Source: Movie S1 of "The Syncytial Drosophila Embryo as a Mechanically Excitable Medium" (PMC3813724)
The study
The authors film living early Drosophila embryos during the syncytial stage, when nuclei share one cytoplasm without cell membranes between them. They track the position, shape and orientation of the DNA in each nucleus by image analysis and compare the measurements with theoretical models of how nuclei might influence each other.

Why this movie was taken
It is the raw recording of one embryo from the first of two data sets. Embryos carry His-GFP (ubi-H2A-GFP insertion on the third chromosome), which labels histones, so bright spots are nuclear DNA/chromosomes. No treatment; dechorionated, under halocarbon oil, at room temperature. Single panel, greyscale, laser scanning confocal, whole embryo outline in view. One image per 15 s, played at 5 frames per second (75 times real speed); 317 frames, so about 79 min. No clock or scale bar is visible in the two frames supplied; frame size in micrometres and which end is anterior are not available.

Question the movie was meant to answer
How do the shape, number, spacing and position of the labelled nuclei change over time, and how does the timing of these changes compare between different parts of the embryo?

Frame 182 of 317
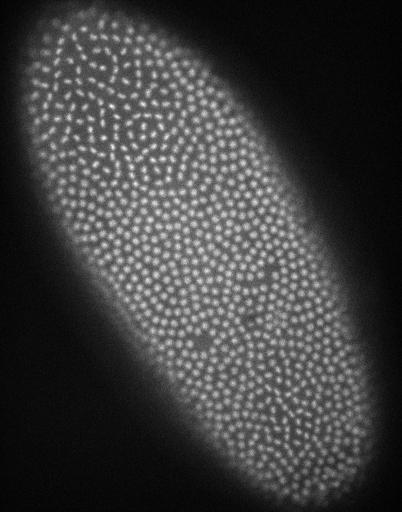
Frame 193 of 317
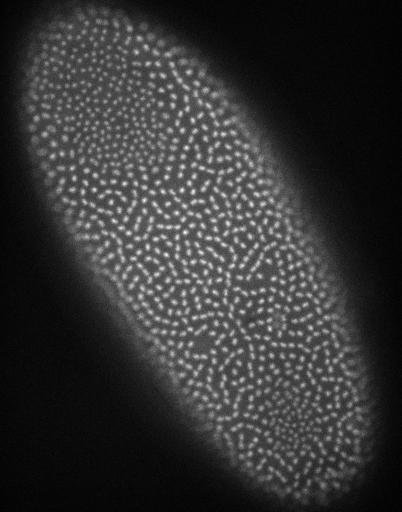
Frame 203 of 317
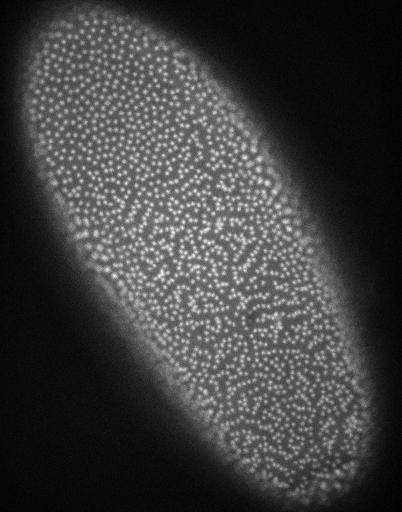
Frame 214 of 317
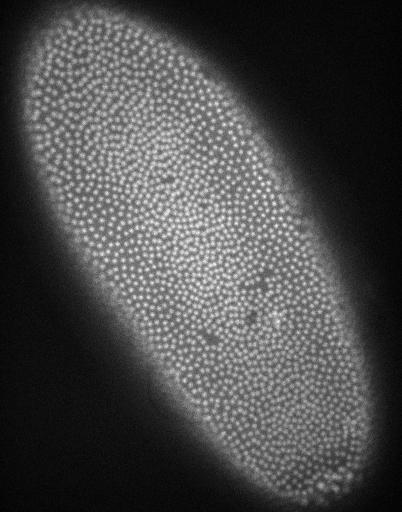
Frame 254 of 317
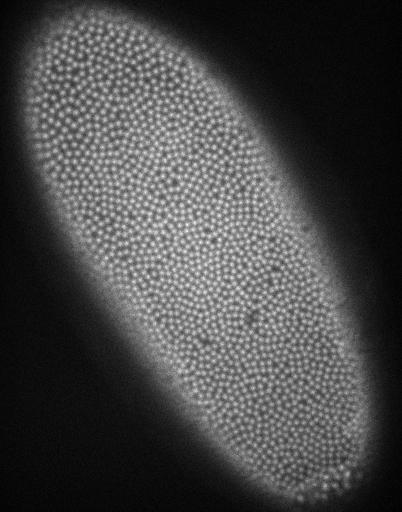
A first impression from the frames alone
The post-mitotic excursion changes axis: nuclei are squeezed sideways onto the midline when the flanks divide last. Seen: after the first three mitoses both halves swing toward their own poles while the middle finishes dividing, then return. In the fourth, bright plates remain on both flanks (199-208) after the midline has split, and nuclei crowd onto the midline (214-217) before partly relaxing by 254. Known: pole-directed yo-yo flows follow mitotic waves, with a return linked to Dia. Inference: the axis is not built into the embryo but set by where division finishes last, with late-elongating spindles acting as the pressure source. Only about half of the squeeze is recovered, so the sheet may be partly plastic.

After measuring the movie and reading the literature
Fly nuclei swing sideways after their last division
In one fly embryo, the swing of nuclei after each mass division ran lengthwise at first but sideways after the last syncytial division, when the flanks split about a minute after the midline, and roughly four fifths of the squeeze then relaxed.

What cannot be settled comes first. This is one embryo, no other movie exists, and nothing was perturbed. Cause is untested, and several measurements below limit the claim.

After each syncytial mitosis the sheet of fly nuclei swings away and returns. The source paper, citing this movie, says the motion is almost exclusively lengthwise. In the last mitosis it is not. Mapping division time and tracking nuclei gives lengthwise/crosswise excursions of 17/2 px after mitosis 11, 8/3 after mitosis 12 and 2/7 after mitosis 13. Flanks lag the midline by 0, 2 and 5 frames. In mitosis 13 all 264 flank grid points move inward, against 252 in mitosis 12 and 36 in mitosis 11. The midline-to-flank count ratio, which does not depend on tracking, rises from about 1.0 to 1.35. The embryo outline stays fixed and the tracker passes a synthetic test.

Coarsely, vectors point from late-dividing to early-dividing regions in 3 of 3 mapped cycles (correlation near 0.9). Exchanging the maps of mitoses 11 and 13 gives only 0.25-0.30; mitosis 12 is not specific. The fast squeeze begins after local flank anaphase in 18 of 18 column-sides.

Against this reading: flipped timing maps score nearly as well, and the match falls to about 0.5 in mitoses 12 and 13 once the linear pattern is removed. Squeeze does not scale with delay within a cycle. A weaker inward drift at frames 175-188, before anaphase, fits the same map. In mitosis 11 the pre-anaphase contraction ran towards the late region, in mitosis 13 towards the early one. So the last mitosis is not just the earlier one rotated, and some transverse convergence may not depend on anaphase order.

The reader's "half recovered" is wrong: about 80% has recovered by frame 254 and 85% by 270. Spindle pressure is only an inference. Attraction among early nuclei, the kind of force proposed in PMC8641897, predicts the same direction, and the timing does not decide.

The source paper plots only slice-averaged lengthwise displacement, for cycle 11; the rest of its text and File S1 do not report the sideways motion. PMC8641897, the nearest paper opened, reports lengthwise rebounds with very low dorsal-ventral speed. Lv et al. 2020, unopened, probably states the general rule of motion away from the front. What is left as new is one embryo in which the rebound becomes crosswise when the flanks divide last. The next step is the same comparison in several whole-embryo recordings.

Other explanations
1. Transverse convergence independent of the anaphase order (dorsal-directed drift, geometry, or continuation of the pre-anaphase contraction). For: the 175-188 drift runs the same way before anaphase; PMC8641897 reports a slow dorsal move and return; the face in view is unknown. Against: the drift stops, with inward speed 0.02-0.10 px/frame over frames 188-200, before the fast phase; the published mean dorsal-ventral speed peaks at 0.5 µm/min against about 1.2 px/frame here, near 5 µm/min if 1 px is about 1 µm (inferred from cycle-13 spacing 9.7 µm in Table S1, a check, against about 9.3 px); M11 shows almost no inward flank motion. About 20%.

2. Projection: nuclei sinking basally seem to move to the centre of view, as PMC1794437 warns. Against: flank density falls short of doubling, the ratio reaches 1.35, and outline and outermost nuclei stay put. About 5%.

3. Midline looks crowded only because it split first. Against: the ratio peaks at 213-217, after both regions have split, and tracked nuclei move. About 3%.

4. Attraction among early-divided midline nuclei instead of pressure from late flanks (the kind of force in PMC8641897). Same predicted direction; not separated by the timing here. About as likely as pushing.

5. Lasting plastic squeeze. Against: about 85% recovered by 270; ratio 1.03 at the end. A small residue (15%) is not excluded.

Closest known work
Nearest opened: PMC8641897 (keyword passages and one long section). Same: rebound after each mitosis following the mitotic wave, with partial recovery. Differs: they report motion mainly lengthwise, a mean dorsal-ventral speed of at most 0.5 µm/min (slow dorsal move and back), and use a one-dimensional model. Left as new relative to what I read: a mirror-symmetric crosswise excursion dominating after M13 in one embryo, with a flank-late timing map. Averaging signed speeds could cancel it (inference); their S7 figure was not seen.

Lv et al. 2020 (Curr Biol, yo-yo movement): not found in the search and not opened; known through citations in PMC8627554 (opened, a check: return reduced in dia mutants) and PMC9259616 (opened). From memory, it says nuclei move away from the wave front, driven by elongating spindles. If so, the general rule is already known.

PMC1794437 (opened): slow cycle-14 flow, towards the middle and ventral to dorsal; a different stage and a net flow.

PMC10645513 (opened): cytoplasmic flows driven by cortical contraction that spread nuclei along the axis; different.

PMC3813724 (source, opened): lengthwise displacement only.

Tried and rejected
- Local scaling of squeeze with flank delay inside a cycle: not found, r = 0.23, 0.12, -0.31.
- Fine-scale spatial match beyond the symmetric pattern: only moderate (0.45-0.76), and flipped maps do nearly as well.
- Specificity to anaphase: not shown; the 175-188 drift matches the same map at 0.92.
- M13 as a simple 90-degree copy of M11: rejected, because the pre-anaphase phases have opposite relations to division order.
- "Only half recovered": rejected; true near frame 230 on one side only.
- Outline shrinkage, saturation, duplicated frames, tracker bias: not supported.
- Push versus pull: not separated.
- M10: timing map noisy and too near the movie start; its excursion is lengthwise (14.3 against 2.6 px rms) but was not tested against timing.

